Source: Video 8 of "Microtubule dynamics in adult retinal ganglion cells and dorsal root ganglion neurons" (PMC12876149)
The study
The authors culture retinal ganglion cells (RGCs, central nervous system) and dorsal root ganglion neurons (peripheral) from the same adult female Sprague-Dawley rats, electroporate them with EB3-GFP, which marks growing microtubule plus ends, and film microtubule growth while neurites regrow on poly-L-lysine and laminin.

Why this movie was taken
Mitochondria were filmed as a check on cell health and organelle transport after transfection. The file has no caption; the text and file number match it to an RGC transfected with EB3-GFP and stained live with MitoTracker (50 nM, 15 min), which labels mitochondria. It is one greyscale panel, taken to be the MitoTracker channel, so bright signal reports mitochondria. Imaging was by spinning disk confocal, 100x oil objective. The methods give one frame every 3 s for 3 min, which fits the 61 frames; no clock or scale bar is printed. The day after transfection is not stated for this cell.

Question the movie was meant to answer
Do mitochondria move in this transfected neuron and, if so, where, in which direction and how fast?

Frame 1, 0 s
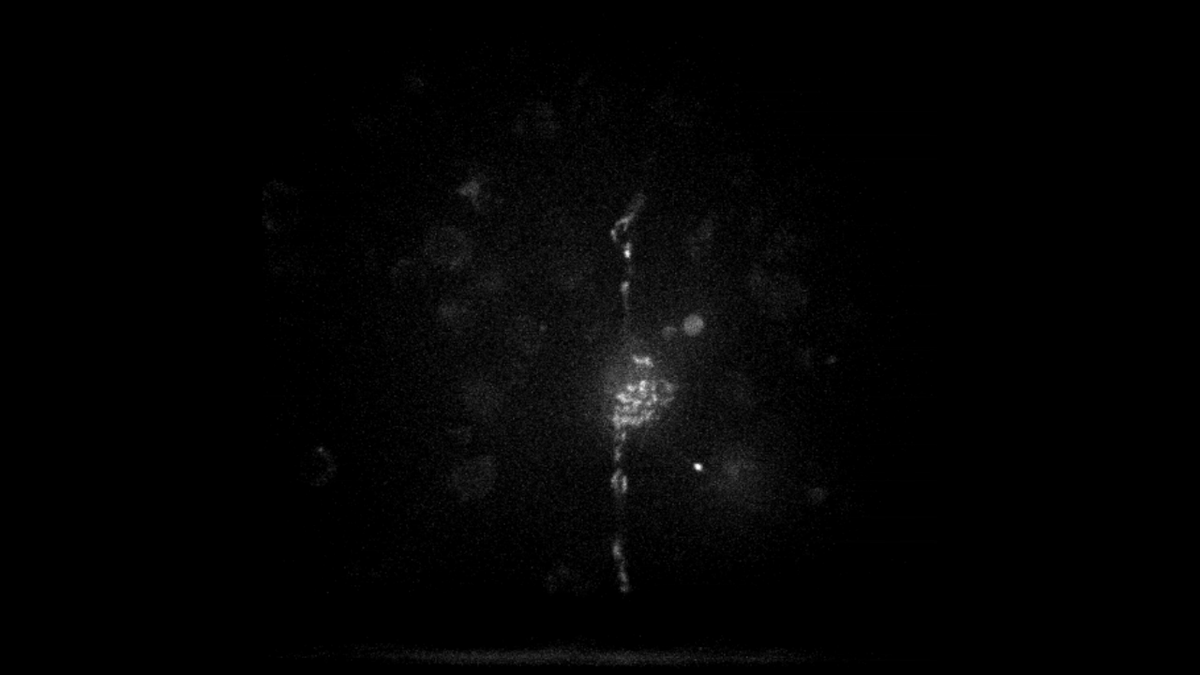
This adult retinal ganglion cell has survived dissociation and electroporation and is bipolar in this plane, with two neurites leaving opposite sides of the cell body. Mitochondria supply ATP and buffer calcium along such processes. From other neurons, kinesin-1 is known to carry them toward microtubule plus ends and dynein toward minus ends, coupled through Miro and TRAK adaptors, while many others stay docked. In axons plus ends point away from the soma, but in dendrites polarity can be mixed, so direction of travel alone would not name the motor here, and neither neurite can be identified as the axon from this frame.

MitoTracker accumulates in mitochondria with a membrane potential, so the crisp short tubules packed in the soma suggest they were energised when stained, and they are neither swollen nor dispersed. A small separate group sits near the base of one neurite, perhaps divided from the rest by the nucleus. Both neurites already hold mitochondria in single file, with unlabelled gaps and looped arrangements that probably line local swellings. Those gaps are where a moving mitochondrion should be easiest to follow. The faint rounded bodies nearby are probably other retinal cells or debris. One frame shows distribution only; the coming three minutes test whether these organelles move.

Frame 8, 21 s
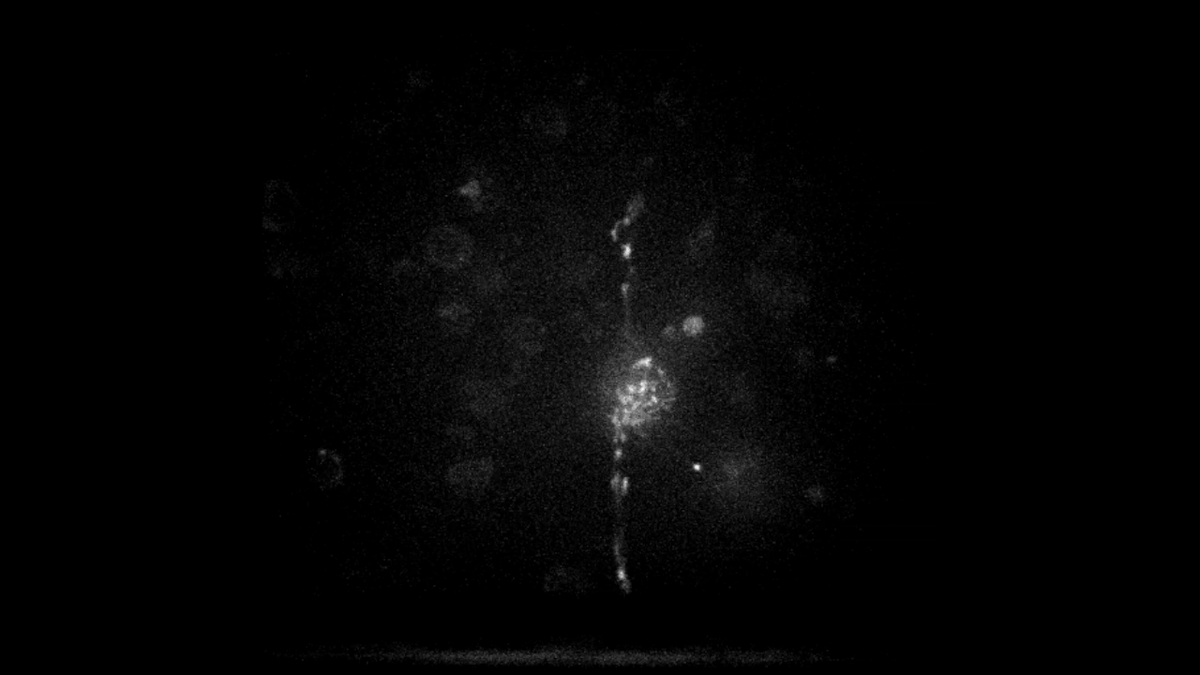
Most neurite mitochondria hold their places over these 21 s, consistent with docking: the bright mitochondrion and its fainter neighbour in one neurite, and the pair in the swelling of the other, barely shift. The gaps have gained no clear traveller. The best candidate for movement is in the outer part of the neurite bearing the paired mitochondria, where it leaves the lit field rather than at a visible tip. A cluster and a spot farther out, separate at first, are bridged by a continuous strand at about 9–18 s; by 21 s the cluster has dimmed and the outer spot has brightened. The spot was already there at 3 s and keeps its place, so a long mitochondrion tilting through focus, or signal gathering at one end, fits better than an organelle arriving from nearer the soma, and I would not assign a motor or a speed.

In the soma, mitochondria appear progressively as an arc joining the small separate group to the main mass. Neighbouring cells change in sharpness too, so a slow focal shift probably reveals mitochondria already there, rather than ones that migrated. The arc makes the small group look like part of a shell, probably around the nucleus, which supports the earlier guess.

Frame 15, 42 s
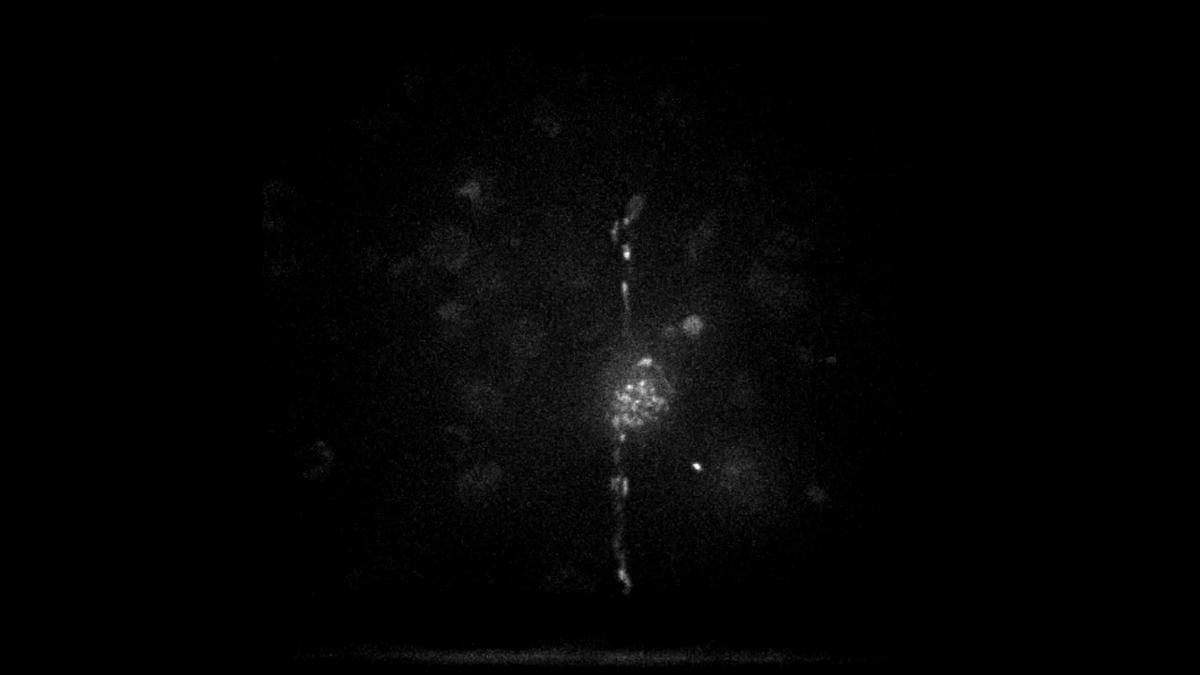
A mitochondrion-like organelle now travels outward from the soma, the clearest transport so far. A small labelled body becomes visible between the soma and the isolated bright spot at about 27–30 s, lies close to that spot at 36 s, and joins it as one elongated signal at 39 s. By 42 s the spot is compact and brighter, so the two probably overlap; fusion cannot be told from close apposition. The spot itself barely moved, suggesting a docked mitochondrion. Such a directed run implies a track, so both probably lie in a thin, weakly labelled third process, which revises my bipolar description. If the soma is 10–20 µm wide, the run is roughly 0.4–0.9 µm/s, compatible with kinesin-driven transport, although polarity here is unknown.

A second change lies between the soma and the swelling of the neurite with the paired mitochondria. The single mitochondrion there at 21 s becomes two spots by 24–27 s. The inner one holds its place, while the outer one lies up to about a quarter of a soma width closer to the swelling and is lost at 39 s. A mitochondrion could have divided or stretched, or two overlapping ones could have parted, with the outer one stepping toward the swelling; it is faint, so focus could also end it. Other mitochondria in the two obvious neurites remain in place, and the outer spot where this neurite leaves the field has not advanced, which weakens the case for transport there.

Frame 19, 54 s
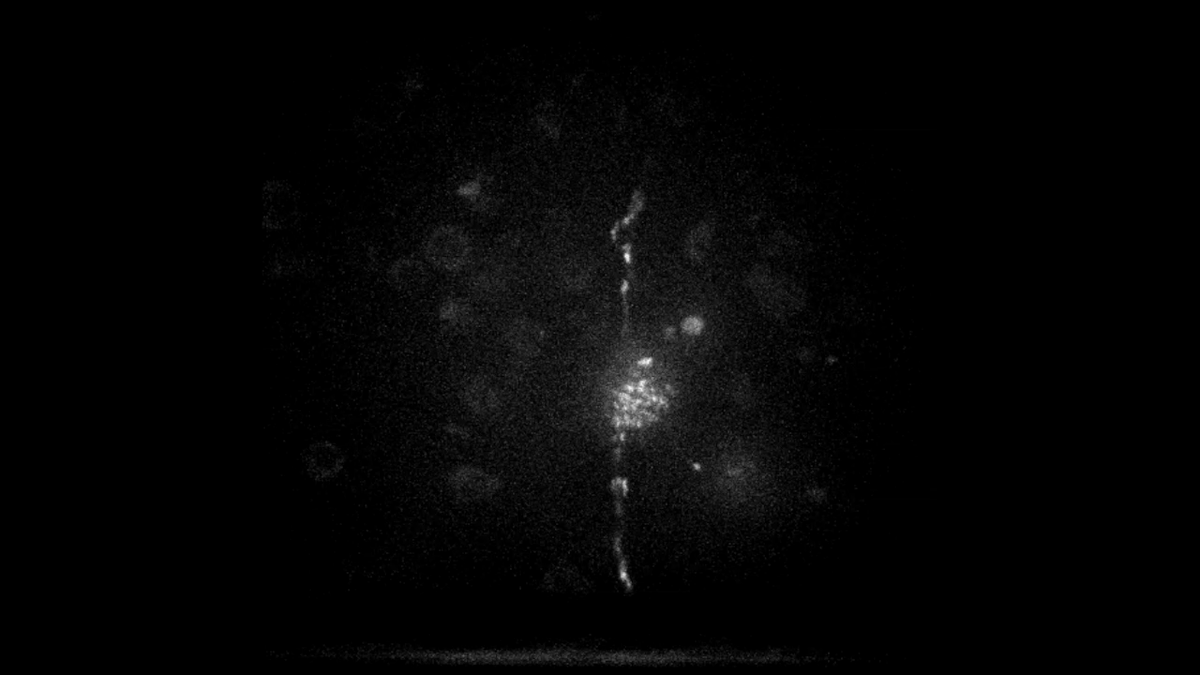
The travelling mitochondrion-like organelle does not stay with the docked one: it passes it and keeps going outward. By 45 s a small body has separated on the side away from the soma, and by 48 s it lies farther out along the same line while the docked spot holds its place. The spot brightens during the meeting by about what the traveller carried at 36 s, as expected if two organelles simply overlap. Afterwards it returns to the slow fading already under way before they met, so its lower brightness gives no sign of lasting fusion or exchange, although transient fusion followed by fission cannot be excluded; in fly motor axons, stationary and moving mitochondria do fuse and divide regularly (PMC4705540). Continuing past a stationary organelle strengthens the case for a third process with usable microtubule track.

Using the same assumed soma width, it leaves at about 0.7–1.4 µm/s, then slows to about 0.3–0.6 µm/s, plausible for motor-driven transport. It is lost by 51 s near a blurred cell, probably because it left focus.

Neurite mitochondria otherwise mostly stay put; the brightest, in the neurite beyond the small somal group, lengthens slightly toward the soma at 51–54 s. The somal arc fades in and out, as expected from focus.

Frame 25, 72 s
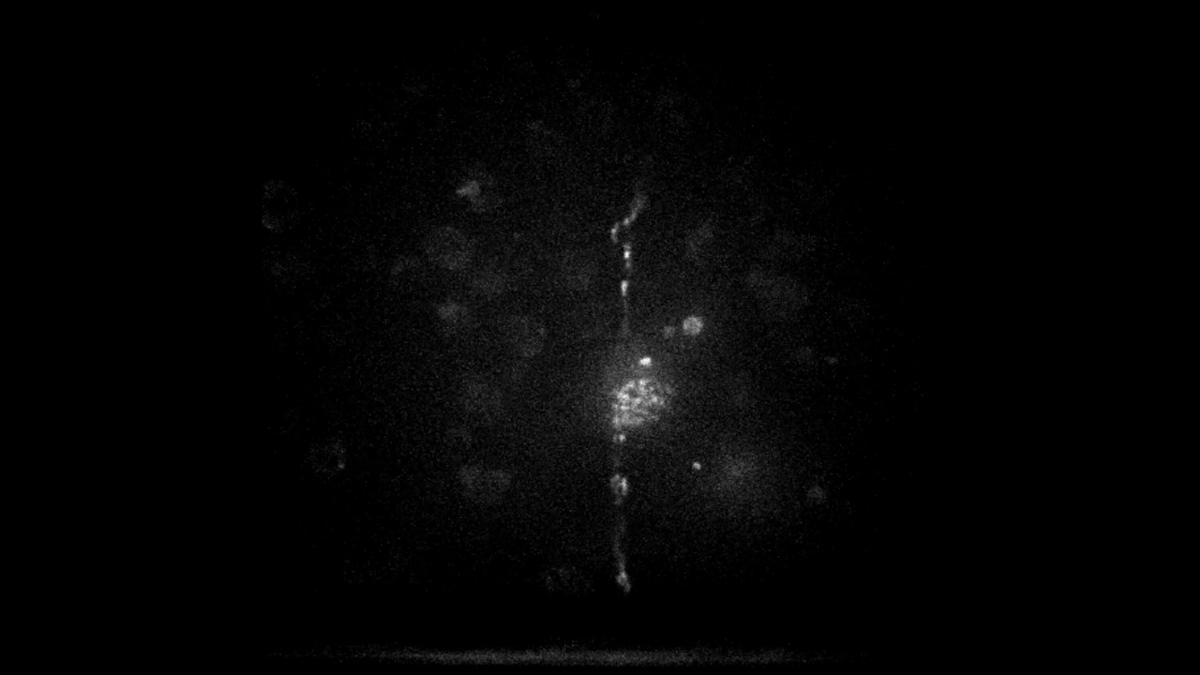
The outer bright mitochondrion of the neurite beyond the small somal group resolves into a short chain, the clearest change in this interval. By 57–60 s a small spot stands just on its soma side, a few micrometres away at most, and it stays there through 72 s while the main body returns to its earlier place. The lengthening at 54 s could therefore have been the start of a division or of a small neighbour separating. A faint body already lay slightly closer to the soma, however, so a neighbour drawing in or entering focus fits as well, and the spot does not run on.

Elsewhere docking dominates. The outward traveller does not reappear, and the mitochondrion it passed stays put in the probable third process, as expected if it is anchored while its neighbour was motor-driven. In other neurons syntaphilin anchors axonal mitochondria to microtubules (PMC4930613), but nothing here identifies the tether.

At the base of the neurite with the paired mitochondria, a second small spot shows beside an existing one from about 54–60 s. A similar pair was visible there at 21–30 s, so this is probably the same mitochondrion returning to focus, not a step toward the soma. A faint signal just outside the swelling draws a little closer to it over 57–72 s, a weak hint of slow movement toward the soma. The soma keeps its crisp tubules, with no sign of swelling or fragmentation.

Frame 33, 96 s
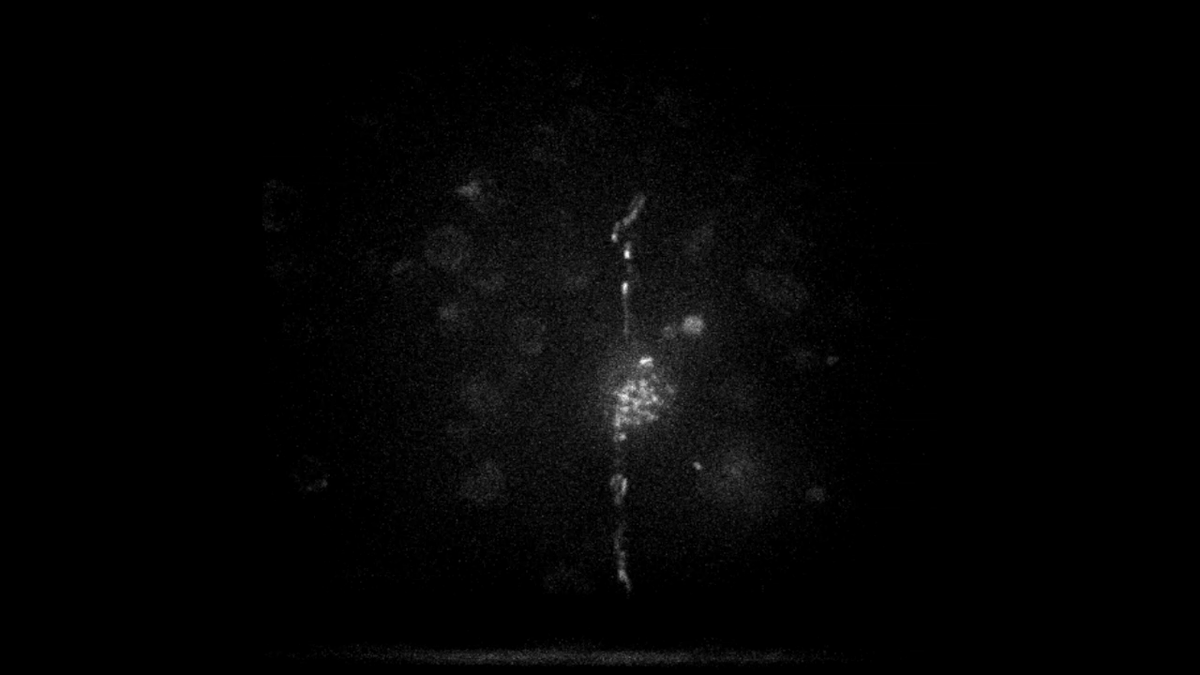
No mitochondrion makes a clear run in these 24 s, so docking still dominates, with small rearrangements at fixed sites. In the neurite beyond the small somal group, the little spot beside the outer mitochondrion is last separate at 81 s; by 84 s it is gone and the outer body looks longer toward the soma. It may have rejoined that body or left focus. At the same moment the inner end of the looped mitochondrion farther out becomes a compact, brighter spot about 1 µm nearer the soma, and stays so to 96 s. The two changes coincide, so a small tilt or focal shift could produce both.

In the other neurite's swelling, one member of the looped pair gains a faint tail on its outer side from about 75 s, where a faint signal had been drawing in, while its partner stays put. This could be a neighbour reaching it, or a tubule lengthening. Farther out, the string near where this neurite leaves the field shows separate spots by 93–96 s.

The outward traveller does not return, which suggests that movement here is occasional, although one focal plane could miss passing organelles. The faint line running toward the soma from the inner docked mitochondrion is somewhat stronger at 93–96 s; it could be a slender mitochondrion or weak dye in the neurite, so that gap is not wholly unlabelled, as I first thought. The small somal group lengthens again, consistent with tilting or focus.

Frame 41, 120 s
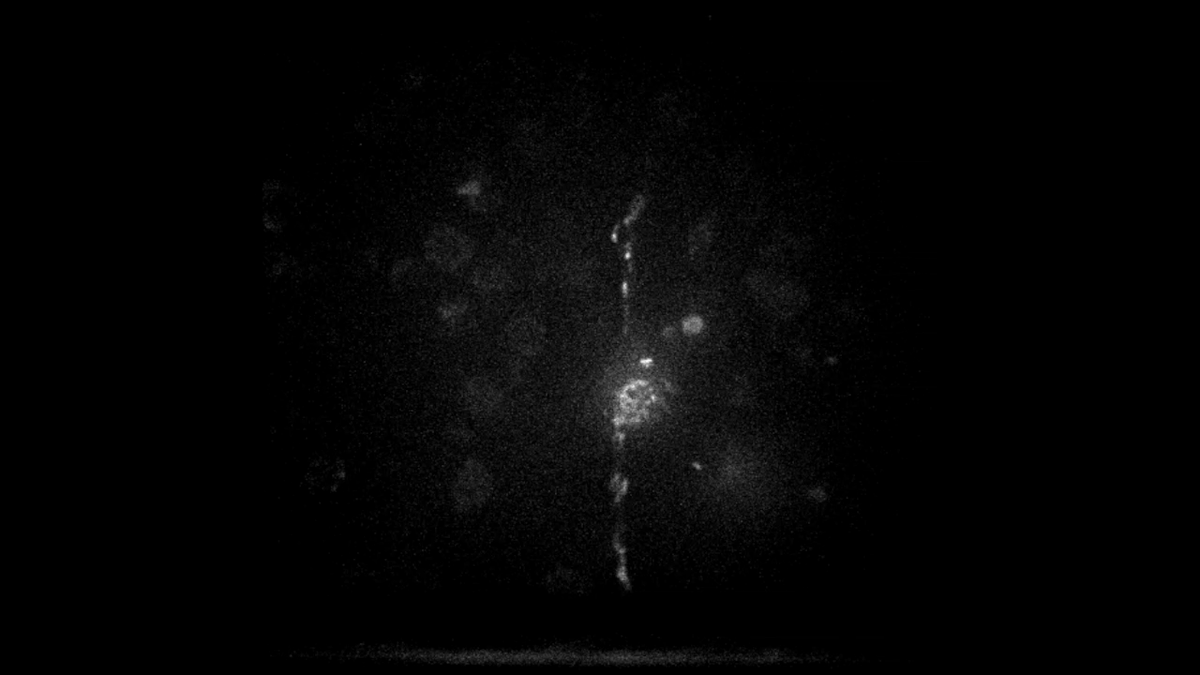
Docking still dominates, and no mitochondrion makes a directed run in these 24 s. The bright mitochondria of one neurite, the pair in the swelling of the other and the isolated one in the probable third process all keep their places, and no second traveller passes along that process. One of the pair keeps the faint tail on its outer side throughout, so that extension is not a brief flicker. The earlier run therefore looks increasingly like an occasional event.

The main change is in the soma, where the packed mitochondria open gradually over about 102–120 s from a dense mass into a ring of tubules around darker spaces. The signal does not stream outward and the tubules stay crisp, so the focal plane is probably reaching another level of the network. The dark centre could be the edge of the nucleus or a region filled by other organelles. If it is nuclear, my placement of the nucleus between the small group and the main mass needs revising.

Near where the swelling-bearing neurite leaves the field, the string of separate spots becomes clearer without a net shift, which also fits focus or local wobble better than transport or fission.

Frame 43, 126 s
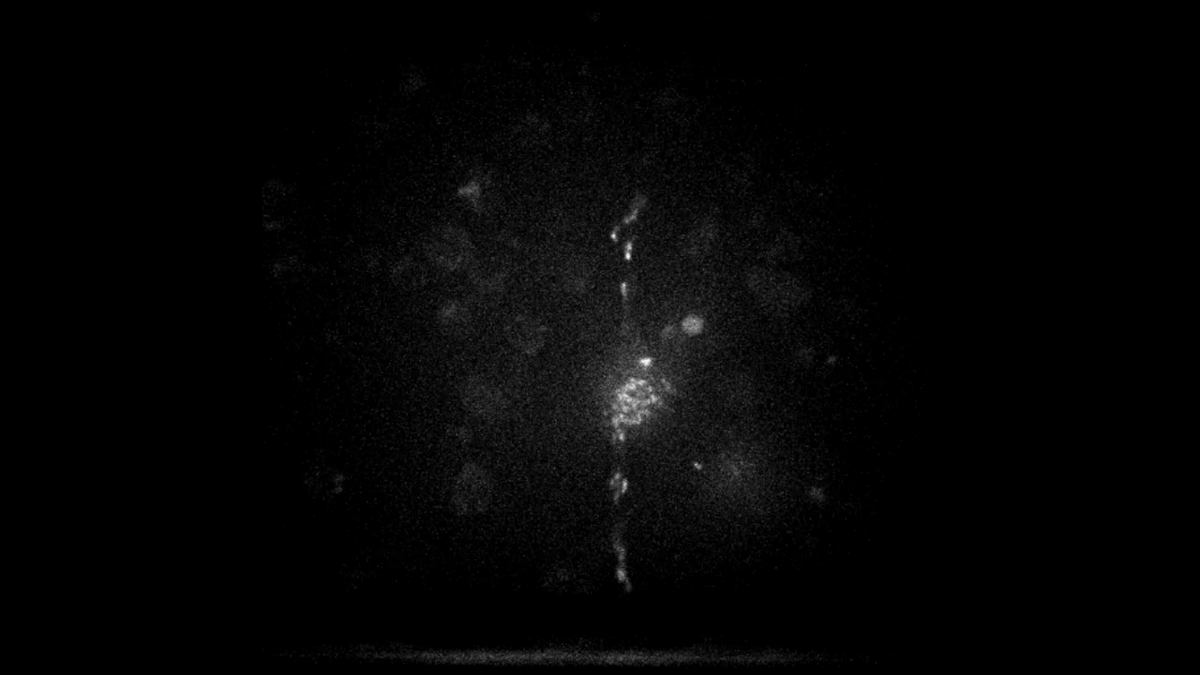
No mitochondrion makes a directed run in these 6 s, and docking continues in both neurites and in the probable third process. The soma keeps the ring arrangement reached at 120 s: tubules around and below the darker centre sharpen into a fine network, but the dark gap itself remains. A gap that outlasts several frames could be the edge of the nucleus or a space held by other organelles, and these frames do not decide between them. The separate tubules give no sign of swelling or collapse.

In the neurite beyond the small somal group, the mitochondrion farther out brightens along its outer part while its inner end stays put. This could be a tilting tubule or a neighbour entering focus, not a step outward. The faint line toward the soma fades as the docked mitochondrion beside it dims slightly and holds its place, so a small change in depth probably affects both.

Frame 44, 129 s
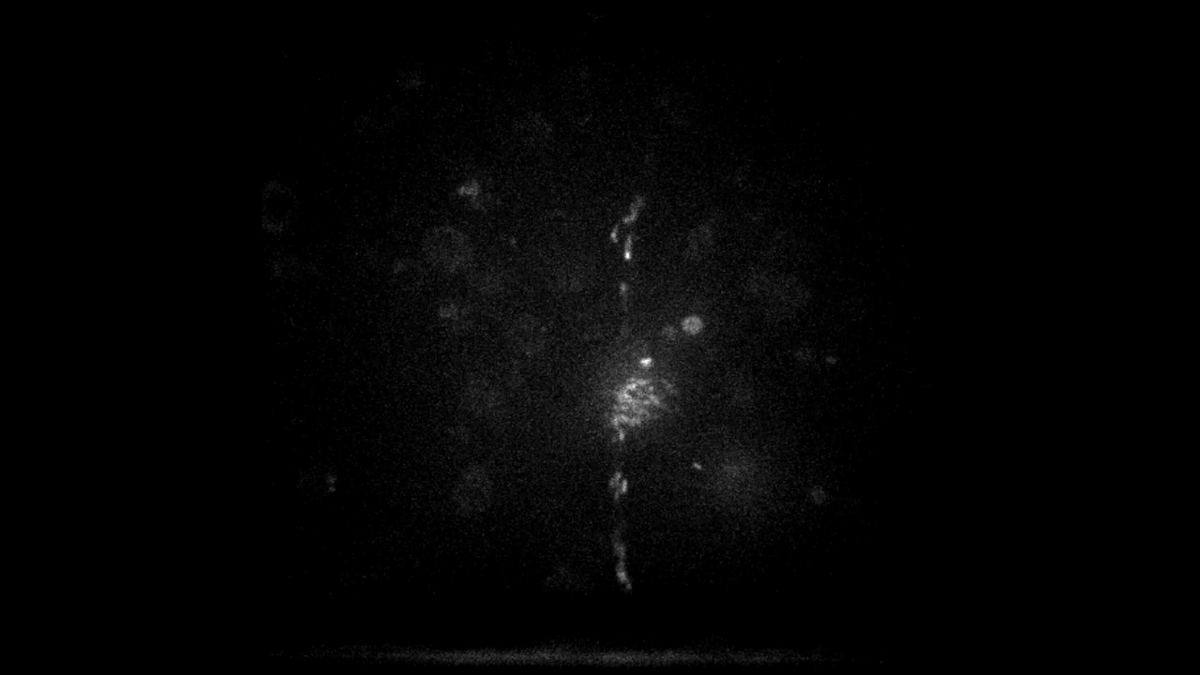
Docking continues in both neurites and in the probable third process, with no directed run in these 3 s. In the neurite beyond the small somal group, the outer mitochondrion loses the extra brightness along its outer part while its inner end stays put and bright. That quick reversal supports a tubule tilting through focus over a step outward. The docked mitochondrion nearer the soma dims by about a third to a rounder spot without shifting, which also fits a change in depth.

The somal network dims a little but largely keeps its pattern: the tubules still ring the dark gap, and the faint ones along the flank facing away from the main mass remain. The whole field is dimmer in this frame, so the loss is probably optical rather than a fall in membrane potential, and the tubules are no less distinct than 3 s earlier, with no sign of swelling.

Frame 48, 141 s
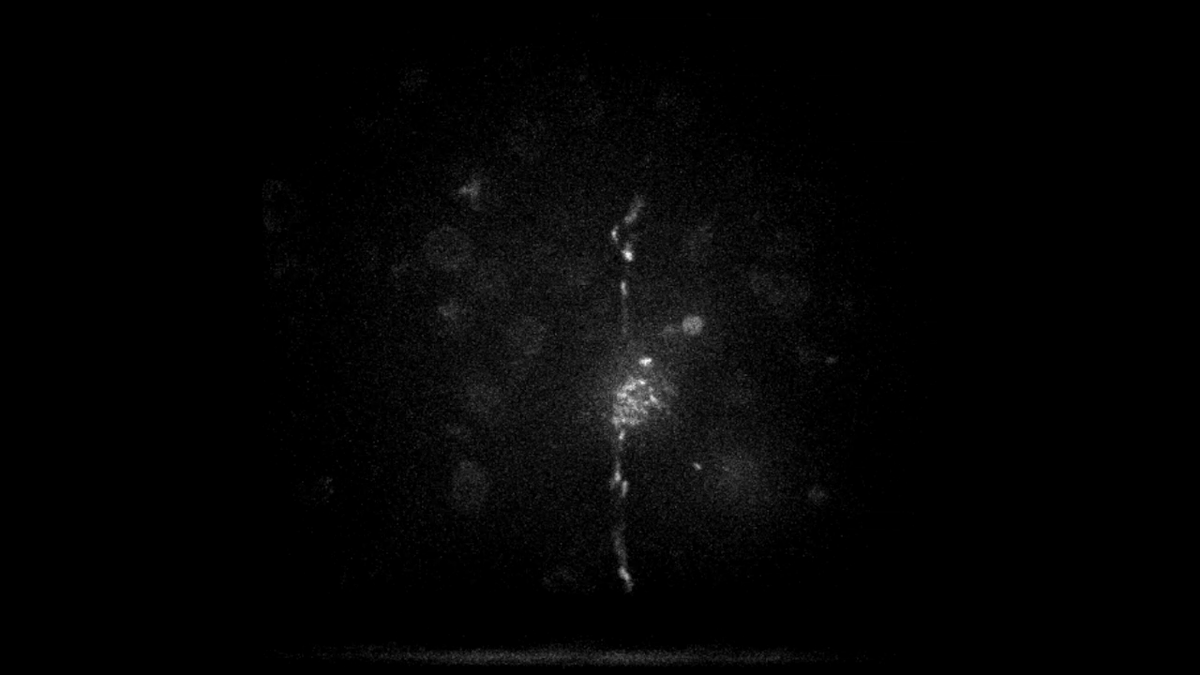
One mitochondrion of the looped pair in the swelling begins to shift toward the soma, the most suggestive movement since the outward run. It narrows and lengthens over 129–138 s; its inner end then reaches toward the neurite's base while the tail on its outer side withdraws between 135 and 141 s, and its partner stays put. Both ends moving the same way suggests that the organelle slides or is pulled along, rather than only stretching from a fixed outer end. By 141 s a thin thread extends ahead of it. A motor could be drawing the tubule toward the soma, as seen in other cells, but the thread appears mainly in the last frame and could be a slender mitochondrion entering focus. It needs to persist or advance before I call it transport.

In the opposite neurite, the outer mitochondrion's extension resolves into a second small spot at 132–138 s, then merges into a compact, wider signal at 141 s. The bright inner end hardly moves, so bunching, close approach or tilting fits better than a run; fusion cannot be judged. Nearer the soma, the docked mitochondrion looks rod-shaped again, so its rounding at 129 s was probably focal. The isolated mitochondrion stays docked, and the soma keeps distinct tubules.

